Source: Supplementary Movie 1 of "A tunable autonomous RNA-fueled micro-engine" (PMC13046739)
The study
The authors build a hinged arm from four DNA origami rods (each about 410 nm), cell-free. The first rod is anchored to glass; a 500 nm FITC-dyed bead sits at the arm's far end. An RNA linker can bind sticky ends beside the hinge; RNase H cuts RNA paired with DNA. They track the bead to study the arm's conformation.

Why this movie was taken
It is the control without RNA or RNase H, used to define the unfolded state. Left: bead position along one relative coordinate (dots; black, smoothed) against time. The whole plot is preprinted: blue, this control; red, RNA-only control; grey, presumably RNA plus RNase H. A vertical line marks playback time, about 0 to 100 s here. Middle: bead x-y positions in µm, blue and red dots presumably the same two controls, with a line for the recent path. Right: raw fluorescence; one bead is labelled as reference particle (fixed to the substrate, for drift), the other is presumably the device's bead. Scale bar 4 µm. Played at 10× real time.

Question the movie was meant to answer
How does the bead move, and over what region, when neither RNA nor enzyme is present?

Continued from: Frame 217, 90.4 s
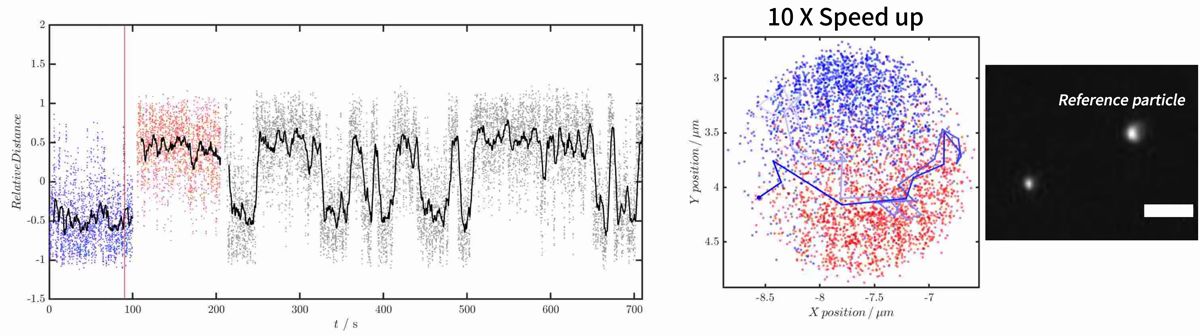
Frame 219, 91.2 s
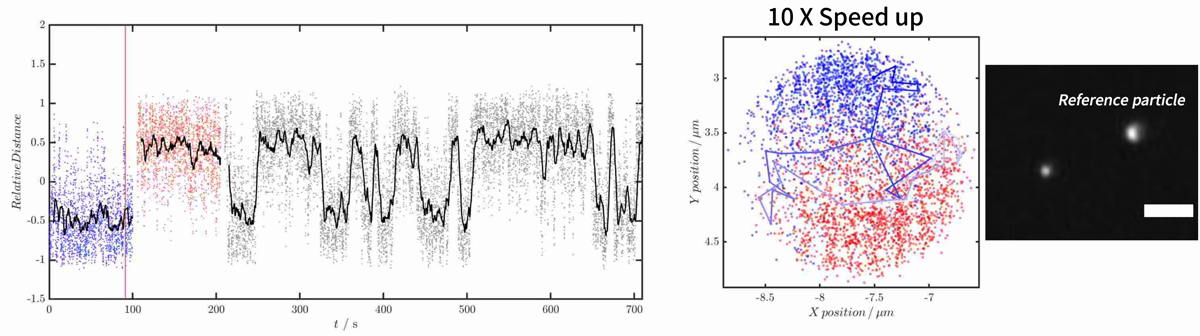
The unlinked arm has wandered back into its preferred basin, so the visit building since 89.1 s was another passing one, about 2 s long and among the longest here. The bead leaves the flank at x ≈ −8.5 µm and crosses the middle along the border (y ≈ 3.6). It slips back to y ≈ 4.1 by just after 90.8 s, then climbs to y ≈ 3.0 by 91.2 s and makes short turns there. Fluorescence puts it near x ≈ −7.1, y ≈ 3.1, matching a slightly earlier point on the path.

The false start matters: the arm reached the border, fell back, and got home on the next try, as expected of diffusion on a gentle slope and not of a latch letting go. The path's corners suggest samples roughly 45 ms apart with steps of about 0.1–0.6 µm, whereas a free bead would average about 0.4 µm. The tether probably confines the bead more than it slows it, and the smoothed trace stays negative.

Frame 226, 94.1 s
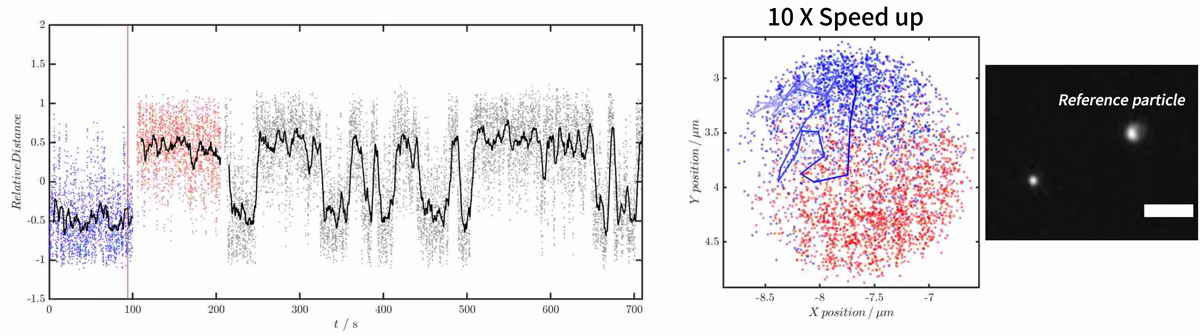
The unlinked arm stays in its preferred basin for about two more seconds, then probes the mixed border twice without going through. The bead sweeps across control territory, dips to y ≈ 3.7 µm by 92.9 s, and makes tight turns on the flank out to x ≈ −8.65, where the arm is probably well extended. Its path then runs out to y ≈ 3.95 by 93.7 s, turns back to about 3.5, reaches 3.95 again nearer the middle, and is at y ≈ 3.0 by 94.1 s. Fluorescence still places the bead near y ≈ 3.8, on an earlier part of the path.

The outward run and final return each cover roughly 1 µm in a few modest steps, so leaving the basin can look much like coming home. That is what passive motion near equilibrium should give, with no RNA or RNase H to drive a cycle, though one pair of swings cannot prove it. Time spent on each side, rather than crossing speed, remains the evidence for bias, and the smoothed trace stays negative.

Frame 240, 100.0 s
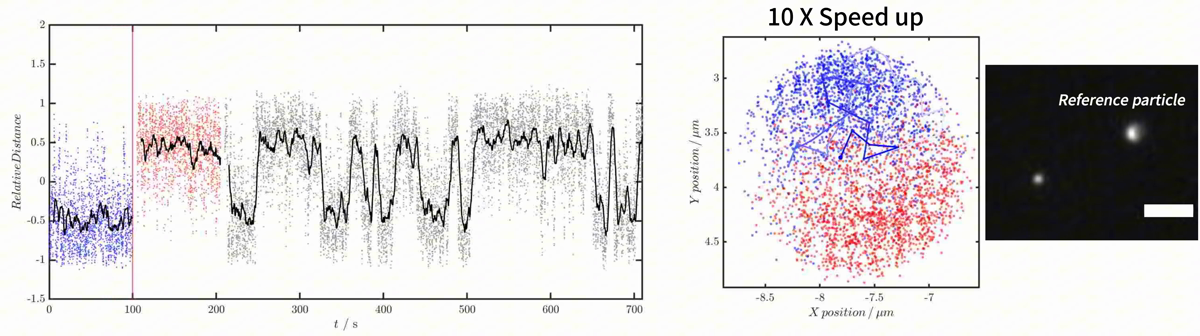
The unlinked arm ends its record as it began, roaming one broad basin with no lasting switch. The bead sweeps to the edge of its range by 96.2 s, reaching x ≈ −6.65, y ≈ 3.5 µm with the arm probably well extended. It then crosses control territory to the opposite flank (x ≈ −8.4) by 97.5 s and is back at x ≈ −7.05 by 97.9 s. It dips to the mixed border near y ≈ 3.8 at about 99 s, and at 100.0 s path and fluorescence both put it there, at y ≈ 3.7. The bead is dim and blurred around 97 s, near the rim of its disc, and sharp again by 99.2 s nearer the middle. Its height probably changes as the arm tilts, because it tends to look blurrier the farther out it lies.

This answers the movie's question: without RNA or enzyme, the bead covers most of a 2 µm disc but favours low y, with visits out lasting up to about 2 s. The smoothed control and RNA-only traces each hold their level for about 100 s, so the grey trace's repeated switching probably needs RNA and RNase H together, one linking the arm and the other releasing it.

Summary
The device is a cell-free, hinged DNA arm anchored to glass, and its bead reports the arm's conformation. With no RNA to bridge the sticky ends and no RNase H to cut such a bridge, only thermal motion moves the arm, within the limits of its tether and hinge. Throughout, the bead mostly roamed a preferred basin at low y, sweeping from flank to flank and often nearing its full reach (22.2 s). It repeatedly swung into territory typical of the RNA-only device, for example at 5.9, 11–13, 20.5, 46.0, 53–54, 58, 63–64 and 89–91 s. Each visit ended within about 2 s. Its position is largely forgotten within half a second. Quieter stretches (24–33 and 69–75 s) left only small drifts in the smoothed trace, which stayed negative to 100 s. The arm therefore probably diffuses in one broad basin with a gentle bias, about 2.5–3 kT if occupancy reflects equilibrium. The hinge's geometry is a likely source of that bias.

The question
Without RNA or enzyme, the bead moves by continual, irregular thermal wandering over most of a disc about 2 µm across. It favours y ≈ 2.7–3.6 µm (relative coordinate near −0.5), where it lies in more than 80% of images, and spends about 5% beyond y ≈ 4.0, with visits out to y ≈ 4.65. The movie answers this clearly for this one device: the full control cloud shows the region, 22.2 s shows the lateral reach, 53.6 and 89.1 s show excursions, and 100.0 s shows the smoothed trace still negative. It answers only partly what "unfolded" means structurally, because the bead reports the arm's end, not the hinge. Height is not measured, though the bead blurs toward the rim, as if it rides on a dome. The path advances in half-second steps and pauses every sixth frame, so it runs a fraction of a second ahead of or behind the fluorescence, and these pauses are not arrests of the arm.

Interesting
1. The two controls overlap, and the RNA-only cloud is about as broad. In the RNA-only movie (100 nM RNA) the bead also swings into control territory, in visits of about a second. RNA therefore shifts occupancy rather than making the arm rigid, and a single crossing cannot tell linked from unlinked. Brief visits might present the sticky ends for capture. I am fairly sure of the overlap but unsure about capture. Dyes on the hinge (FRET) with simultaneous bead tracking would test it.

2. The unlinked arm's bias points almost straight toward low y, while the RNA-only preference is turned sideways, so the two poses are probably not exact opposites. The bead also favours the outer part of its disc, more like a fairly stiff arm tilting on one hinge than a freely jointed chain. The bias could come from hinge geometry, repulsion between rods, or the anchoring angle. The bias is clear, its cause is not. Comparing many devices while varying hinge length and salt would separate these.

3. The preprinted grey trace switches between levels close to both controls, with plateaus from roughly 7 to 150 s. Its own movie's caption gives 500 nM RNA with 80 nM RNase H at 37 °C, so this suggests repeated linking and cutting without lasting damage. I am moderately sure. Low dwells should shorten with more RNA, high dwells with more enzyme, and inactive RNase H should abolish the enzyme-driven release.

